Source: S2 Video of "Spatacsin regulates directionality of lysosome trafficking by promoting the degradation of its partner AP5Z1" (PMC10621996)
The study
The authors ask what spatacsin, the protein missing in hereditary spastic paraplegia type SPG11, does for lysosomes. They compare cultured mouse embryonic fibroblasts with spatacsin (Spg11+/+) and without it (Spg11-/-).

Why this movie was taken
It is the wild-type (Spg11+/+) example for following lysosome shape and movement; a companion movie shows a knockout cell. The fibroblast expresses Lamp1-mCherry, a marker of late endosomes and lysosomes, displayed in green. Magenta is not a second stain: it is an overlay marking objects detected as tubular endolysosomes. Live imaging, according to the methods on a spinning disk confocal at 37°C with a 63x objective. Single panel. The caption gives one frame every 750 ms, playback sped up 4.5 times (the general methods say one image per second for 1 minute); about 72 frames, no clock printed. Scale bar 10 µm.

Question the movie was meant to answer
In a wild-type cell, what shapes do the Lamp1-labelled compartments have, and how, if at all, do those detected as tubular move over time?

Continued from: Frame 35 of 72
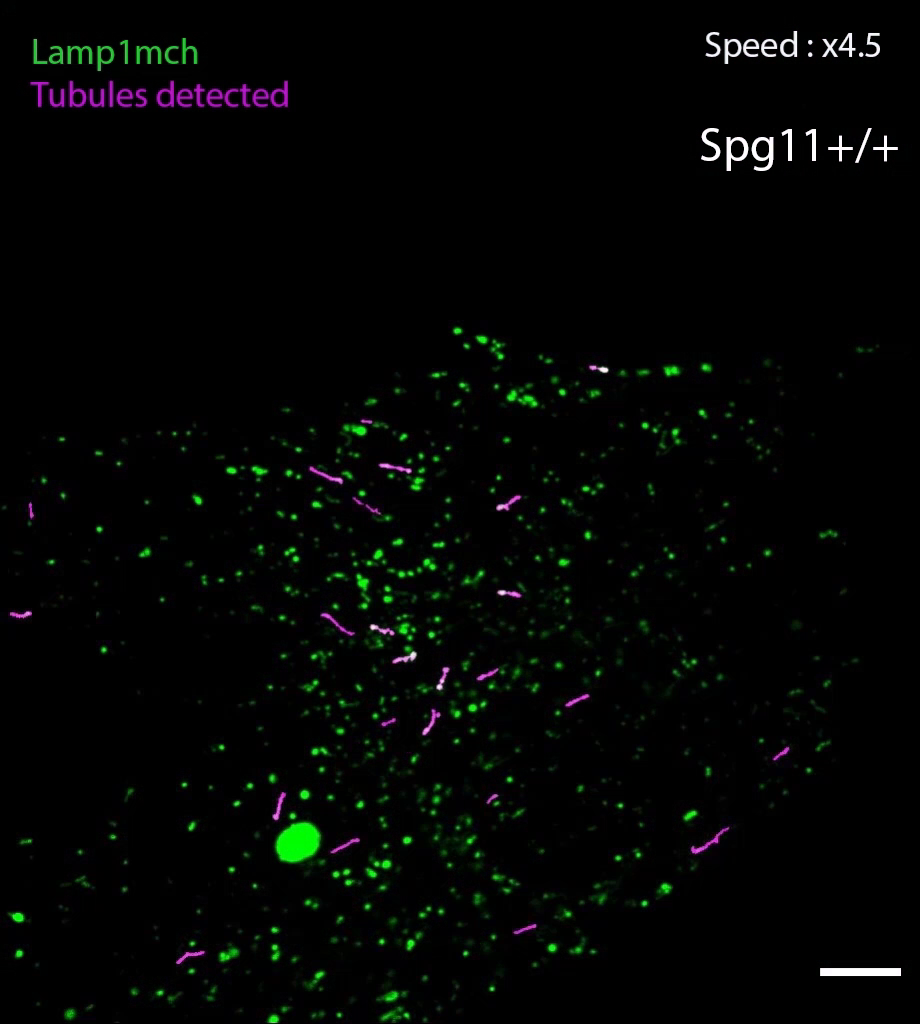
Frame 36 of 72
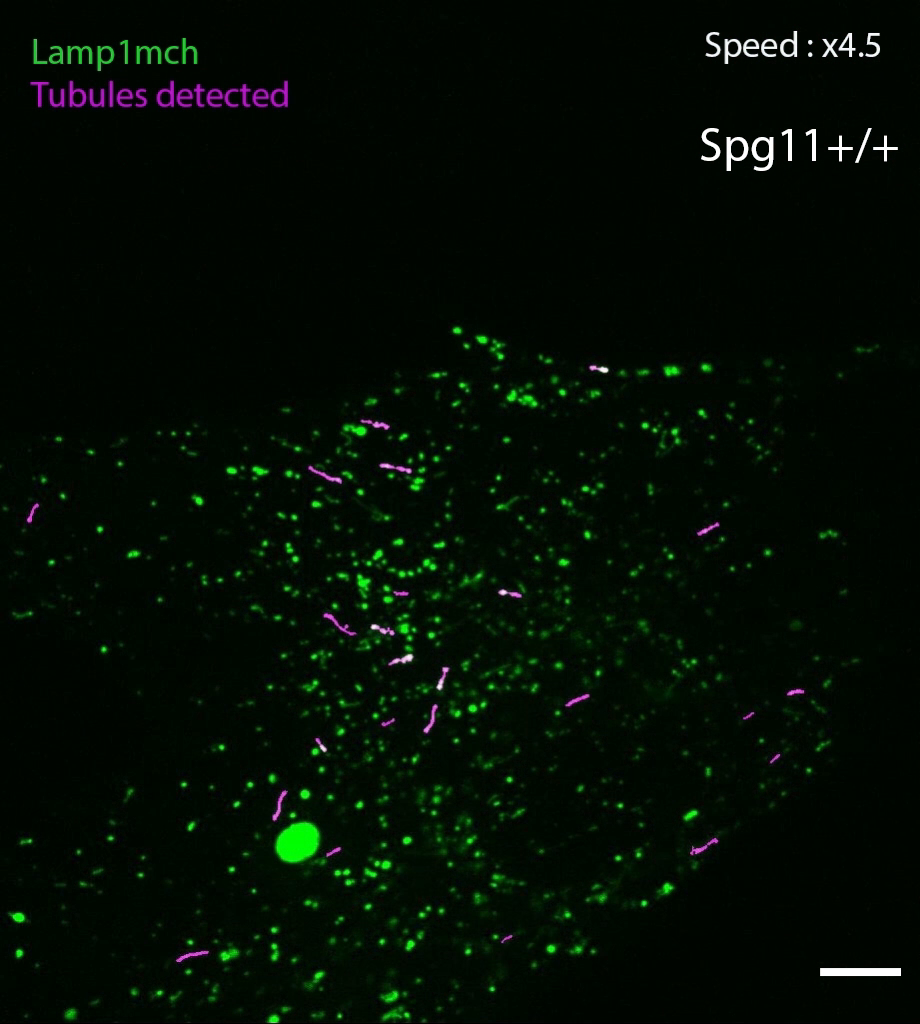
The tubule approaching the huge Lamp1 body now reaches its edge. Its visible length drops from about 3.5 to 1.5 µm in one interval, because its rear advances by about 2.5 µm while its front gains only about half a micrometre. Elastic recoil against a held front would do this, but the front can no longer be followed against the body's bright rim, so the tubule may equally be slipping past or beneath it. It has not visibly fused.

At the lower right margin, a thread also shortens from about 5 to 3.5 µm. Its outer end fades while its inner end stays put, which fits retraction, fission or fading out of focus. The rod that slowed sharply has almost halted and straightens, so its bend was temporary. Most other tubules shift by less than 1 µm.

The formerly Y-shaped tubule loses its mark but remains visible. New marks appear as the whole image brightens slightly, so they do not establish new tubules.

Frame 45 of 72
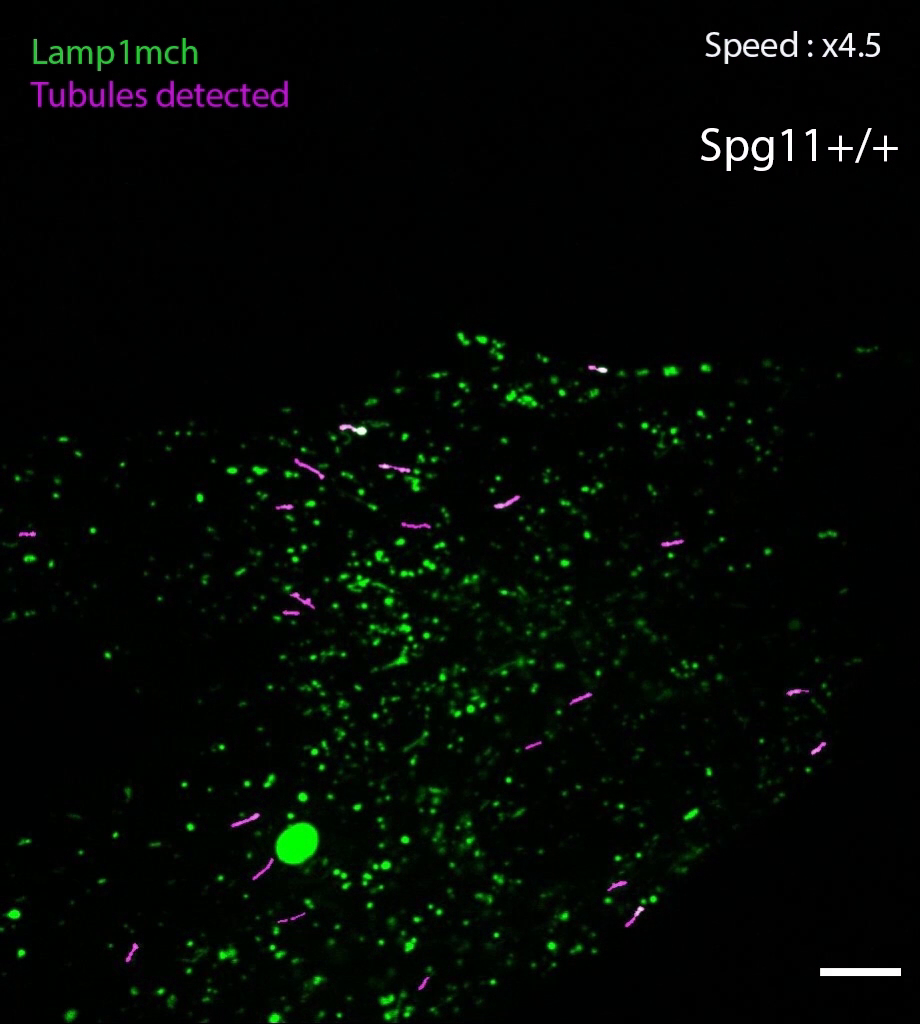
The wild-type cell's tubules keep switching between holding, running and reshaping. The curved tubule beside the huge Lamp1 body folds into a tight hook and loses its mark, but stays visible for several seconds. It then opens into a nearly straight, 3–3.5 µm tubule a few micrometres further from the central cytoplasm. Probably one end was pulled in a new direction while the other was held, then followed. A second tubule emerges from along the body's lower edge and draws out to about 3.5 µm on its outer side. It is probably the one that had approached from the centre, so the body was passed rather than fused with. It then turns back to within about 1 µm of the body.

In the far-left cytoplasm, a bright endolysosome travels about 13 µm outward in under 7 s. It runs, slows, runs again at about 4 µm/s, then almost stops. It is rod-like while moving and more compact at rest, so pulling may stretch it. By contrast, a tubule on the right creeps steadily inward at about 0.6 µm/s, and others stay parked, again suggesting control of motors or tethers on each organelle.

The formerly Y-shaped tubule regains its mark, confirming a detection loss. No cut is resolved.

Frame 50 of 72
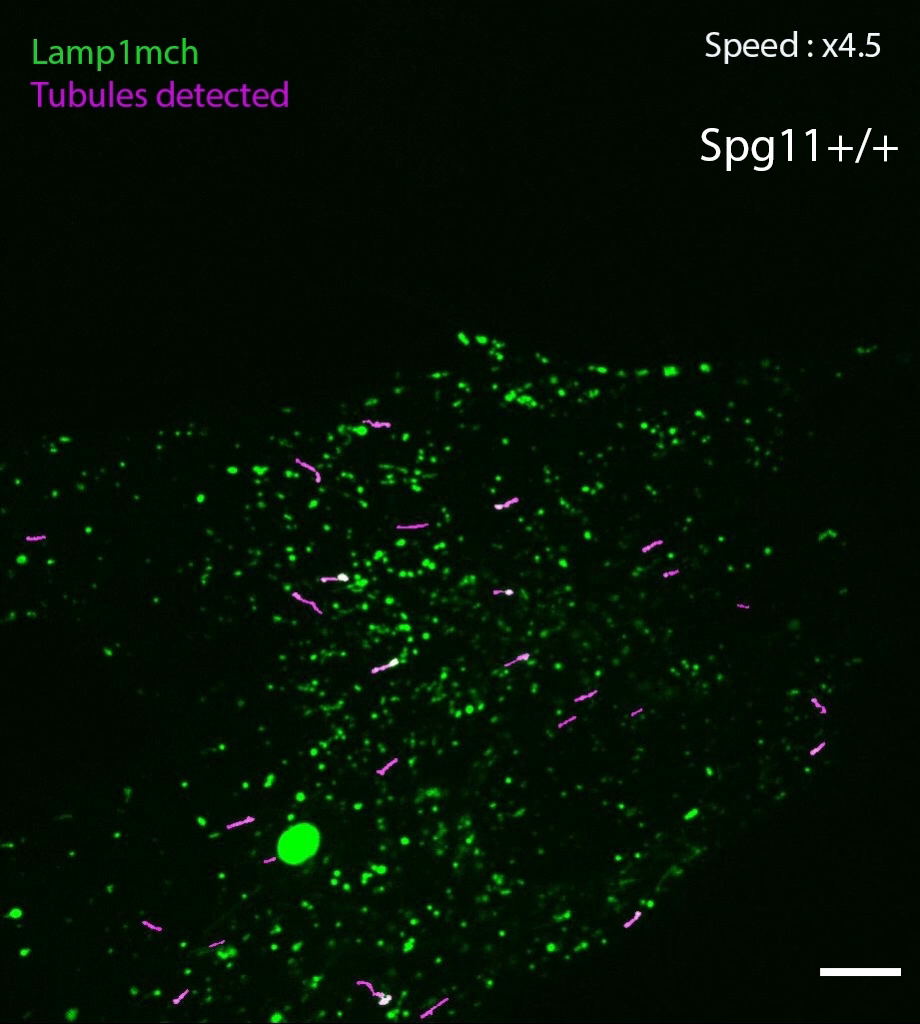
The tubules keep switching between steady hauling and rest. South of the central bundle, a tubule slides along its own axis toward the huge Lamp1 body, gaining about 4 µm in 3 s. Its rear gains somewhat more than its front, so it shortens from nearly 4 to about 3 µm. This milder recoil again fits motors pulling near the front while elastic membrane follows.

A branched compartment in the central cytoplasm, already present unmarked, is first marked with a short side arm, then as a single tail with a bright body for over 1.5 s. The arm itself remains visible, now looking like small round neighbours of the kind that lined up there before, so the branch was probably a chance alignment and neither retraction nor cutting needs to be assumed.

Left of the cluster, a thin tail extends further outward and a bright body becomes distinct behind it, probably a tubule pulling its bulb along. The right-hand tubule keeps creeping inward, slightly faster than before, then pauses, while the one beside the huge body barely shifts.

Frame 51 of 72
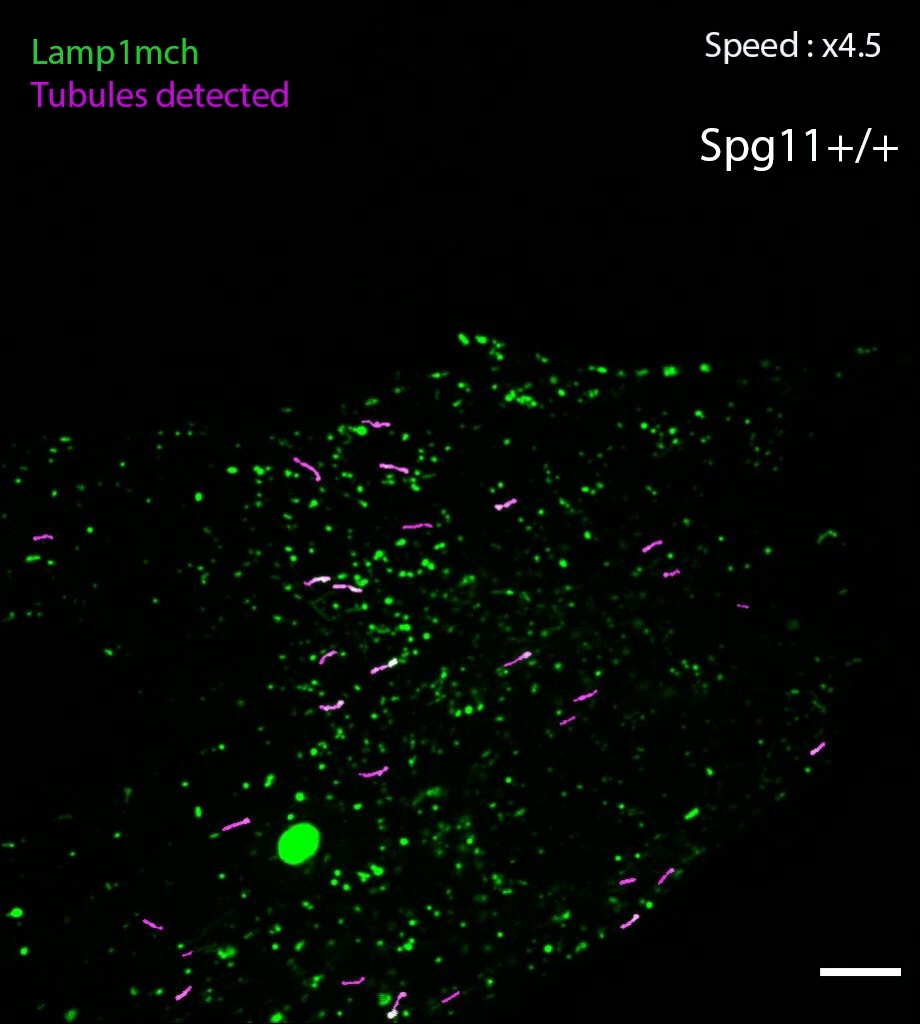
Hauling and stretching continue, now with an ambiguous parting. Near the lower margin, a curved tubule joined to a bright round body gives way, within one interval, to a shorter tubule lying about 2.5 µm from a body still in place. The tubule may have been cut and pulled away. However, another tubule had run into the far side of the same cluster a few seconds before, so one organelle passing through is at least as likely.

The tubule south of the central bundle switches from recoil to stretch: its front gains over 2 µm, its rear about 1.5 µm, and it lengthens from about 3 to 3.7 µm. It also swings onto a course that would pass beside the huge body, so that body is probably not its target.

Left of the cluster, tail and bright body move outward together by about 2 µm, strengthening the case for one organelle. At the far left, a compact endolysosome becomes rod-like as it shifts inward, again suggesting that pulling stretches it; a thin tubule just beside it creeps the same way.

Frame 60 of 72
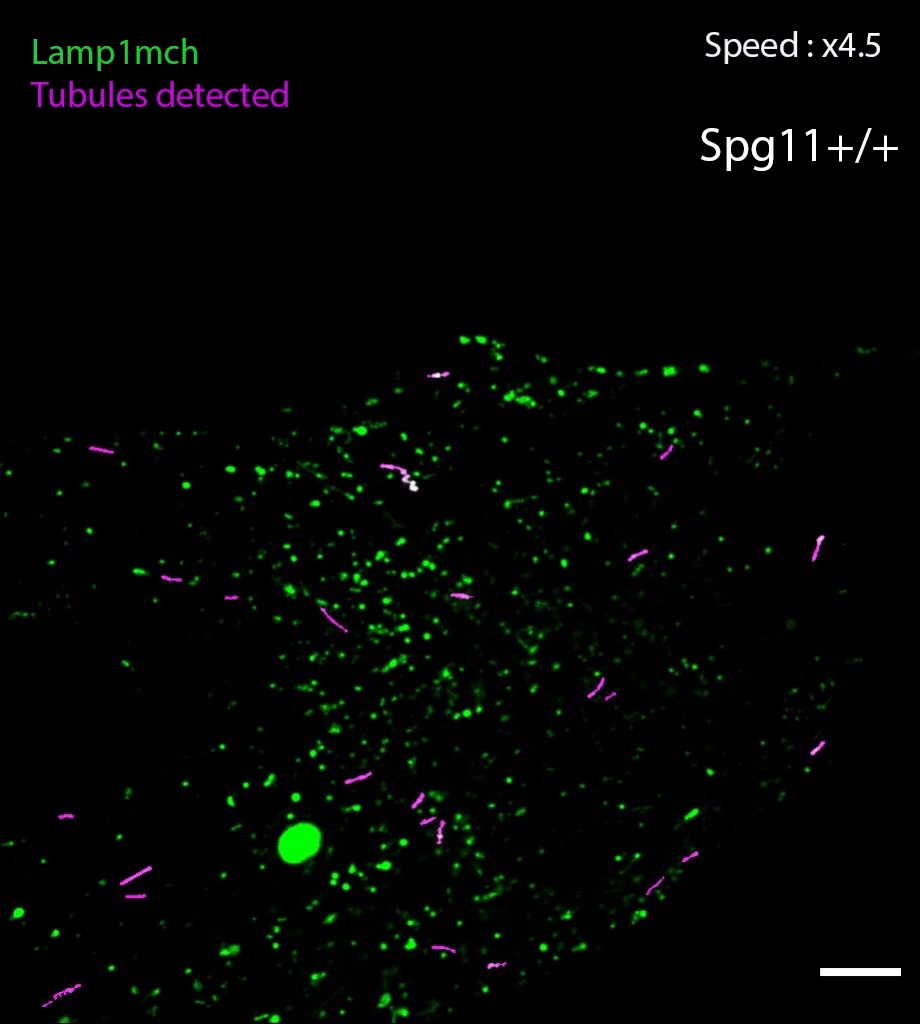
Long-range transport dominates this interval, with tubules carried both inward and outward. The tubule resting beside the huge Lamp1 body leaves on a straight outward course of about 14 µm. It creeps at first, then accelerates to nearly 4 µm/s as it lengthens from about 3 to over 4 µm, as if pull on its leading end increased. In the lower left, the longest tubule of the movie, 6–7 µm, runs outward at about 4 µm/s and then slows, with a shorter one nearly parallel to it; two tubules end to end could look like one.

At the far left, the thin tubule runs about 17 µm inward, and the bright endolysosome that had become rod-like follows a few micrometres behind, finally on nearly the same path. They probably share a microtubule or bundle. Near the upper left margin, what is probably one rod covers about 10 µm inward at over 4 µm/s. The tubule that parted from the body near the lower margin turns round and travels about 9 µm inward.

Near the right margin, an arched compartment slowly straightens over several seconds into a 3 µm tubule, one arm lengthening, as if that end were pulled. The tubule south of the central bundle halts and hooks briefly before straightening. No fission is resolved.

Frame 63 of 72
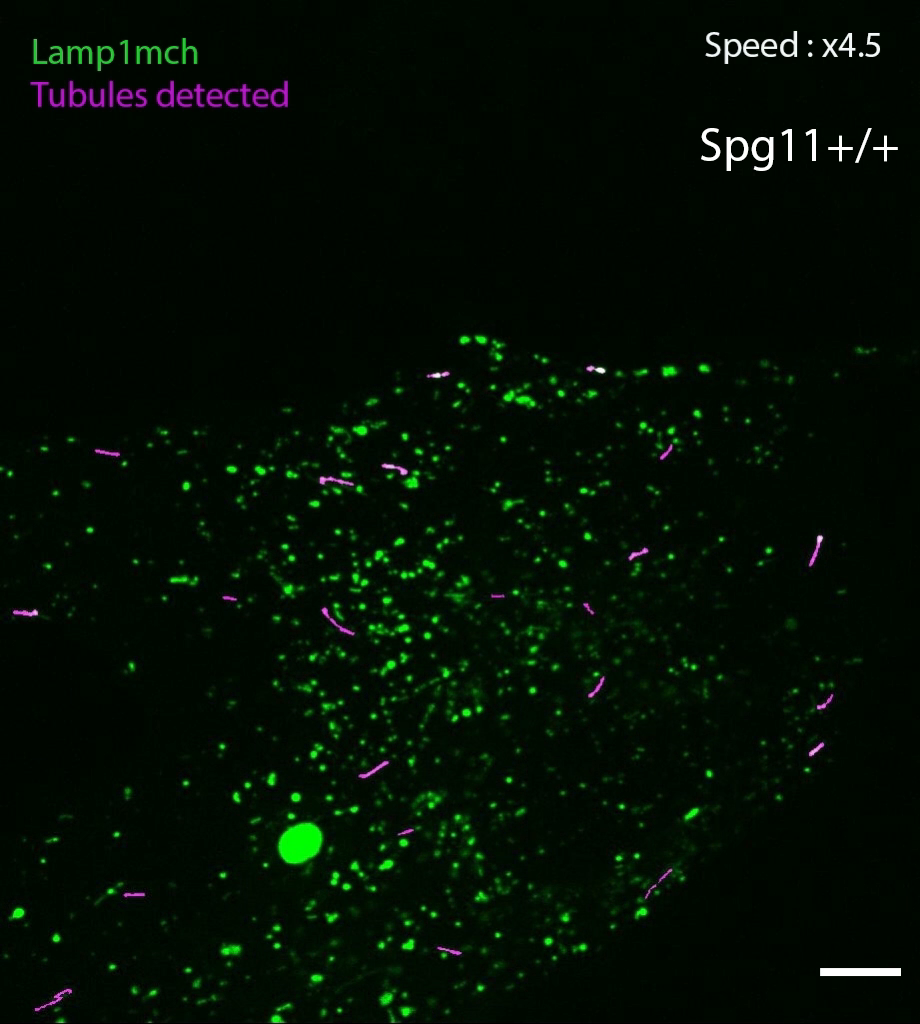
Several fast runs end here, and tubules appear to leave brighter compartments in two places. At the far-left edge, a faint thread begins to emerge inward from a bright round body that stays in place, about 1.5 µm by the end. In the central cytoplasm, a thin tubule in line with a brighter compartment first lengthens by about 1 µm, then lies apart from it and travels roughly 2 µm further, while faint signal stays behind. Motors may have drawn out and severed a tubule, but a passing tubule that had overlapped the compartment would look the same.

Elsewhere in the far-left cytoplasm, the bright follower covers about 2 µm in one interval and catches the thin leader, which has slowed and then stops beside a round body. The three then form a compact row that loses its mark; fusion is not resolved. The rod near the upper left margin drops from over 4 to about 0.3 µm/s.

Just above the huge Lamp1 body, a tubule moves away toward the cell centre, its front outrunning its rear, so it stretches from about 3.2 to nearly 4 µm. The round bodies that shared a mark with the upper parked tubule are separate again, confirming that detection had merged them.

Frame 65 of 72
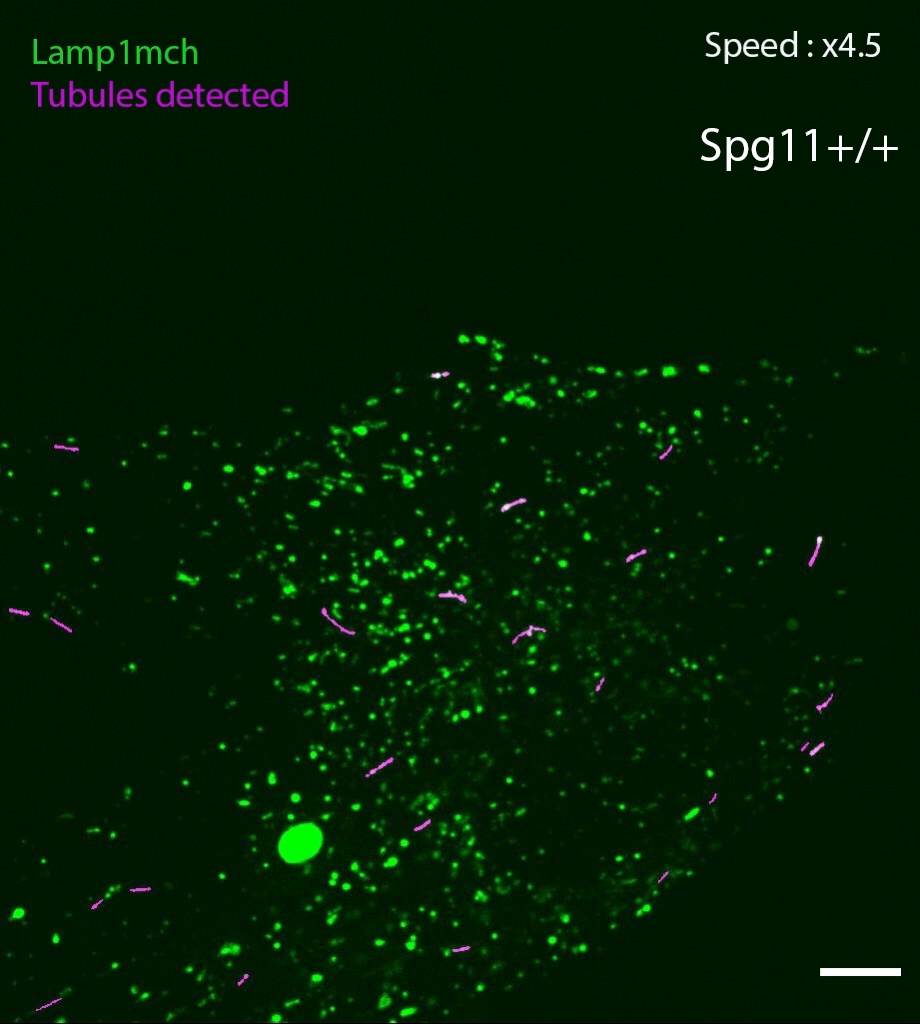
Reversal extends to one of the fastest carriers. The rod near the upper left margin, which ran inward and had almost stopped by the last note, now runs back away from the cell centre, covering about 5 µm in 1.5 s at nearly constant length (about 3 µm). It is faster in the second step (nearly 4 µm/s). The near-stop may have been a stalemate between dynein and kinesin, then resolved in favour of the opposite motor.

At the far left edge, the thread that had begun to emerge from a bright round body extends inward, making a continuous mark almost 6 µm long with a tubule parked behind. One interval later the mark is in two pieces, but the bright body bridges part of the gap: it has been shifted about 1 µm inward and touches the rear of the inner tubule. That fits a tubule pulling on the body it was drawn from, not yet a cut.

Above the huge Lamp1 body, the stretched tubule slows to about 0.5 µm/s without clearly recoiling, while a shorter one nearby travels about 2 µm toward the centre. The parked curved tubule holds still. Several new central marks fall on compartments already visible.

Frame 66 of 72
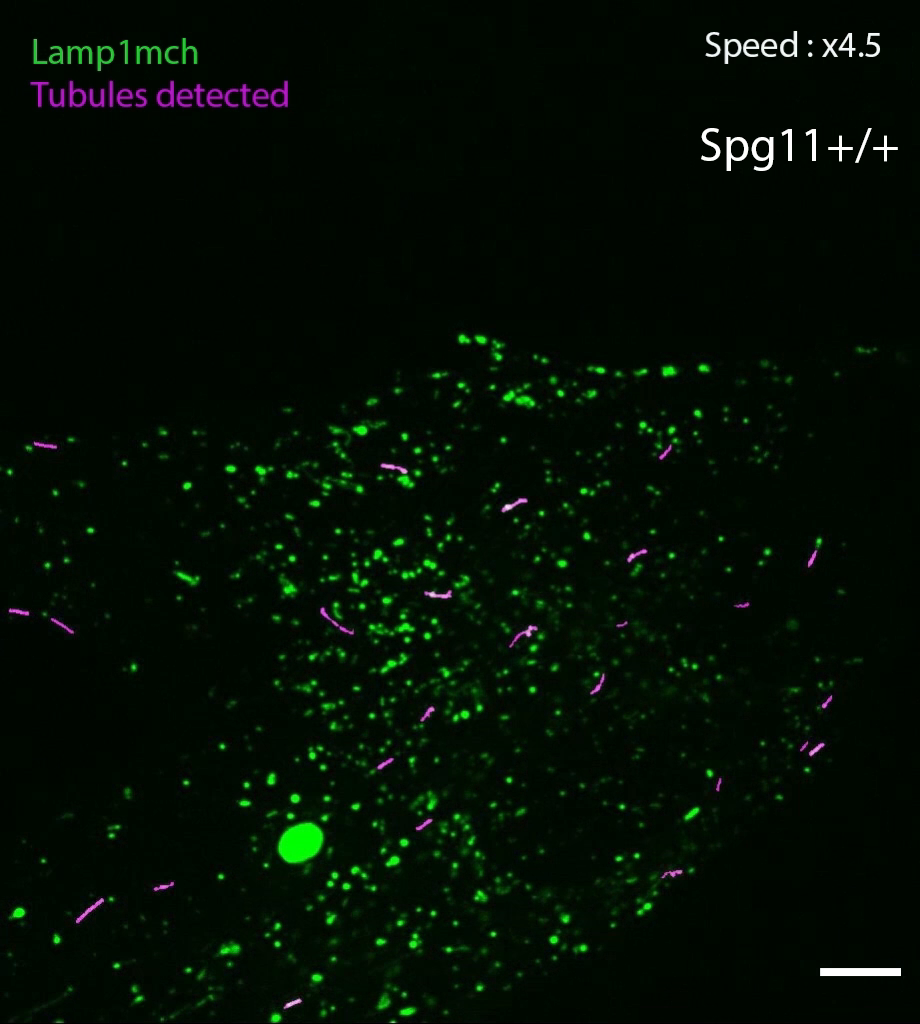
Tubules now hold in one place and run in both directions in another. Above the huge Lamp1 body the stretched tubule stays put: only its half toward the cell centre is marked, but its brighter rear part remains visible where it was, so the shorter mark does not show recoil or a cut.

In the lower left, two carriers a few micrometres apart move in opposite directions. One runs about 3 µm inward at nearly 4 µm/s. The other, a short tubule in line with brighter bodies, probably slides about 2.5 µm outward as one unit of some 4 µm, although its outer end could instead have stretched.

The rod near the upper left margin continues outward at about 3.4 µm/s and constant length, so its reversal is sustained. At the far left, the inner tubule barely advances, and the bright body still touches its rear, displaced about 1 µm inward, while the outer tubule is parked. The pull may be balanced by whatever holds the body, so fission remains unresolved.

